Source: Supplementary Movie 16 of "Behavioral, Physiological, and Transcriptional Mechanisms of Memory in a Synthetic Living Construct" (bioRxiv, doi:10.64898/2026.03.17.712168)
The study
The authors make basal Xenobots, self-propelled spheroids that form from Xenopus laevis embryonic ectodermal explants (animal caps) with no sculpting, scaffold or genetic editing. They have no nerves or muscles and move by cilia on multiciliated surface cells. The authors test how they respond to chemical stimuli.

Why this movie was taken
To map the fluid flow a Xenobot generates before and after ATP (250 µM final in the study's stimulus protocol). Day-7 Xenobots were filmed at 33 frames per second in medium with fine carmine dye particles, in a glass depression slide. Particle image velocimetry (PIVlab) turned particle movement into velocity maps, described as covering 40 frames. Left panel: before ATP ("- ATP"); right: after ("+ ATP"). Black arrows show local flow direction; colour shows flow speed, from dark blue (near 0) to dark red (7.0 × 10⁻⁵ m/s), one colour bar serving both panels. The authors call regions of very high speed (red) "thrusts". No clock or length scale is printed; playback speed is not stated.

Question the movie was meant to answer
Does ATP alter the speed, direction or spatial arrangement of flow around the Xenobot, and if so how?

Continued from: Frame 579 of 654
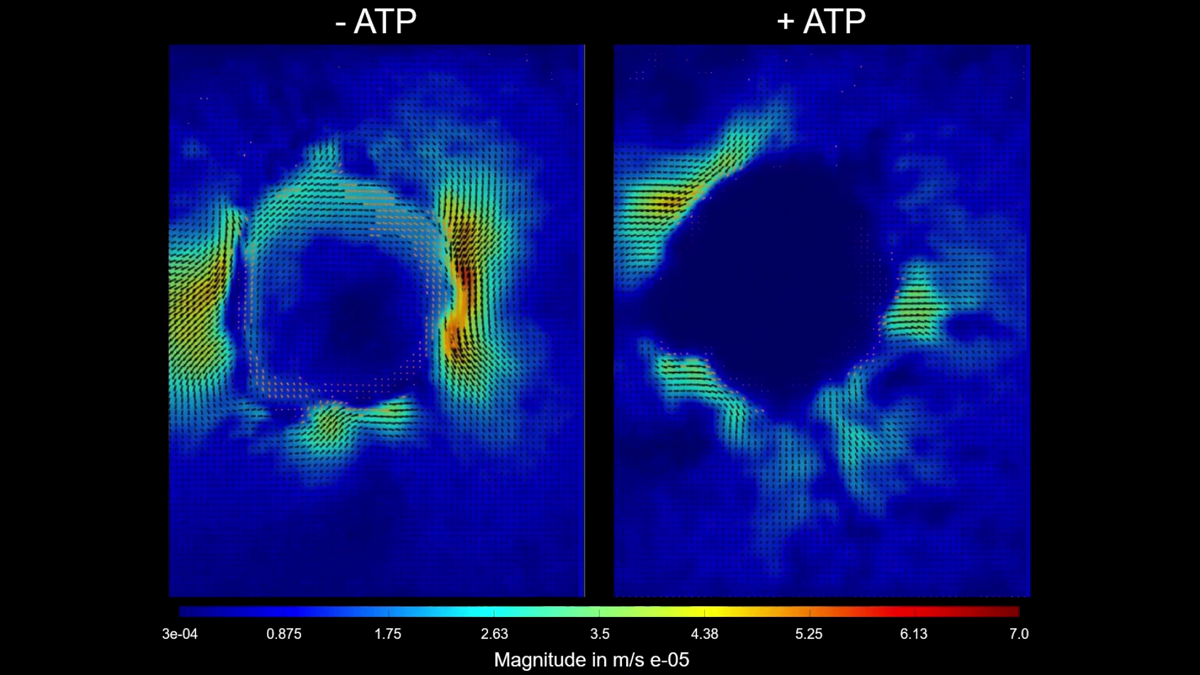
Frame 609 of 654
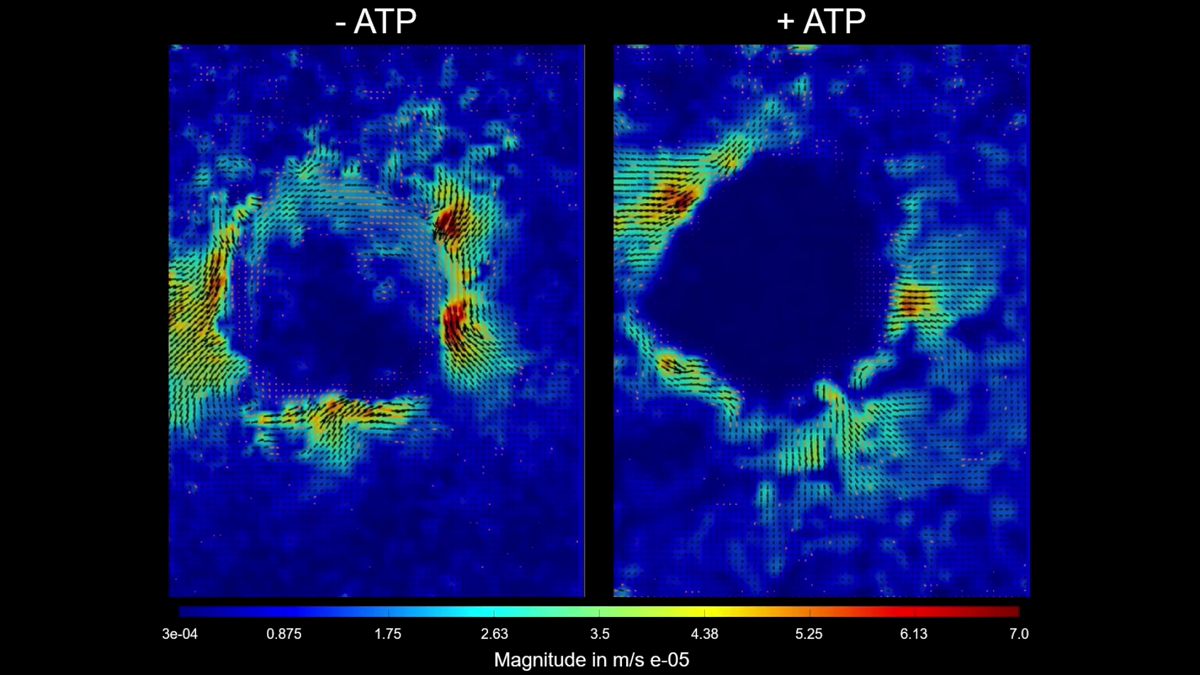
The Xenobot's momentary pumping is again shown after the smooth layout, which held unchanged through most of this interval and gave way in one update in both conditions. That simultaneous switch supports a time average over a physiological change. The sequence may also have restarted, since about 40 maps would have been shown by now and the two pre-ATP right-flank thrusts recall the opening, so I would not count this as a new ciliary response.

Before ATP, the right flank again shows two thrusts near 7 × 10⁻⁵ m/s with slower flow between them, where the average showed one stream near 5 to 6. Intermittent or shifting foci would blur this way. The two lower-edge patches are joined in a band near 5.

After ATP, the upper-left reaches about 6, the opposite jet about 5 to 6 and the lower-left about 5, with broad lower fans, all at the averaged sites. Fixed ciliated groups probably set where water is pumped, while stroke timing or sampling varies the momentary speed. ATP remains associated with distribution rather than higher peaks.

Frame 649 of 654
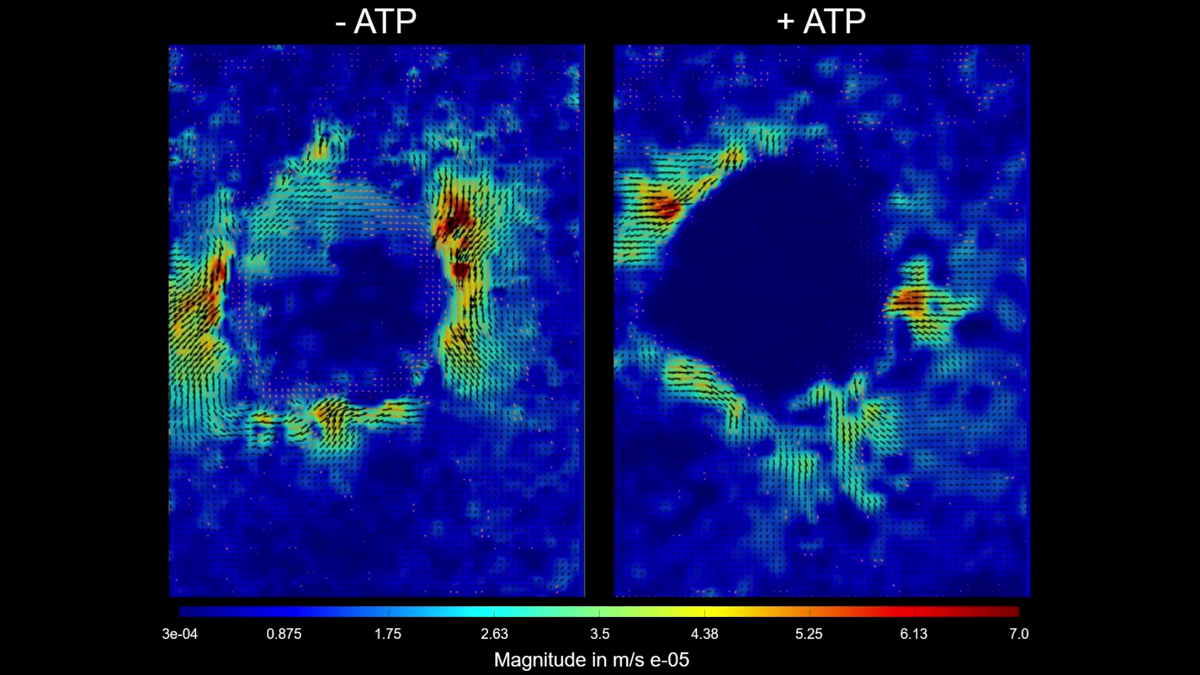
The Xenobot is almost certainly being shown replaying its opening pumping, because all three map updates match the early sequence in both conditions, so they add no independent evidence about ATP. Before ATP, the right-flank thrusts again merge near 7 × 10⁻⁵ m/s, ease to about 6 while still joined, then climb back near 7. After ATP, the upper-left stream dips and recovers, while a compact thrust near 6 appears beside the inward jet and vanishes at the next update, just as before. Independent ciliated groups would hardly repeat such a sequence by chance.

Taken over the whole movie, ATP is associated with a body that stops turning and with weaker, rearranged flow. Two strong downward streams along the flanks give way to several spaced thrusts: inflow on the right, outflow at the upper left and below. Water above about 5 covers roughly an eighth of its earlier area on average. The cilia still drive water, so probably the balance or direction of their output across the surface changed, perhaps through purinergic calcium signalling, but the flow maps show neither calcium nor beating. Changed orientation or shape remains an alternative for the layout, since the outlines differ.

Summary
The basal Xenobot moves water with motile cilia on multiciliated surface cells, without nerves or muscles. Flow depends on where those cells sit, how their beat axes align and how they beat. No clock is printed, so times are frame numbers; the 39 momentary maps span about 1.2 s if they come from consecutive camera frames.

Before ATP, the body turns clockwise in every map, at about 2–3 × 10⁻⁵ m/s at its rim and zero near its centre. Two streams drive water downward along opposite flanks from frame 1 on, the right near 7 × 10⁻⁵ m/s, with weaker patches along the lower edge. Wide water motion comes and goes (frames 249, 349, 399, 549). After ATP, the body stays still. Water leaves through an upper-left stream, comes in through a jet on the opposite side, runs along a lower-left site and leaves through lower fans. These sites surge together briefly (173, 323, 429), but also alternate (399). Sites persist while speeds fluctuate in both conditions, probably reflecting fixed ciliated groups. Both panels show a time average at about frame 579, then replay the opening (609–649).

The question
Yes: speed, direction and arrangement all differ. Arrangement: two dominant flank streams before ATP, and several spaced thrusts after it (frames 1, 173, 349, 489; most clearly the average at 579). Direction: both flanks drive water downward before ATP; afterwards water enters on one side and leaves at the upper left and below. Speed: thrusts weaken overall. Single post-ATP peaks of 5–6 × 10⁻⁵ m/s, about 7 at 429, overlap the pre-ATP range, but water above about 5 covers roughly an eighth of the earlier area on average, and less than before ATP in each of the 39 paired maps. Pumping does not stop, yet rotation does. In the study's companion films another view of the flow shows a turning body before ATP and a still one after, and a circling Xenobot stops for most of its ATP film. One Xenobot here, with different outlines and no vehicle control, cannot show that ATP caused the difference.

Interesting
1. Pumping sites hold position while their output changes between maps. I am fairly sure of the fixed sites, much less of the cause. Shared stroke timing is doubtful, because cilia within one Xenopus epidermal cell are spread through their 20–30 Hz beat (PMC7616087), so uneven particle sampling may contribute. High-speed imaging of cilia, flow maps from denser particles and later staining of the same body for acetylated tubulin would test it.

2. The body turns before ATP and is motionless after it, although the cilia still pump. Rotation is usual for day-7 Xenobots (PMC12015265). Probably the remaining thrusts and torques nearly cancel, but adhesion to the glass or simply weaker drive could also stop it. The stillness is certain in this record, its cause is not. Summing forces and torques from three-dimensional flow maps, and nudging the stopped body, would separate these.

3. Wide background motion recurs only before ATP, sometimes strongest around the right flank. The body's centre stays still meanwhile, so the slide or image did not shift. Flank-driven flow, drift of the water or false particle matches remain; confidence in a ciliary origin is low. Body-free wells, distant tracer beads and reversible ciliary arrest would help decide.

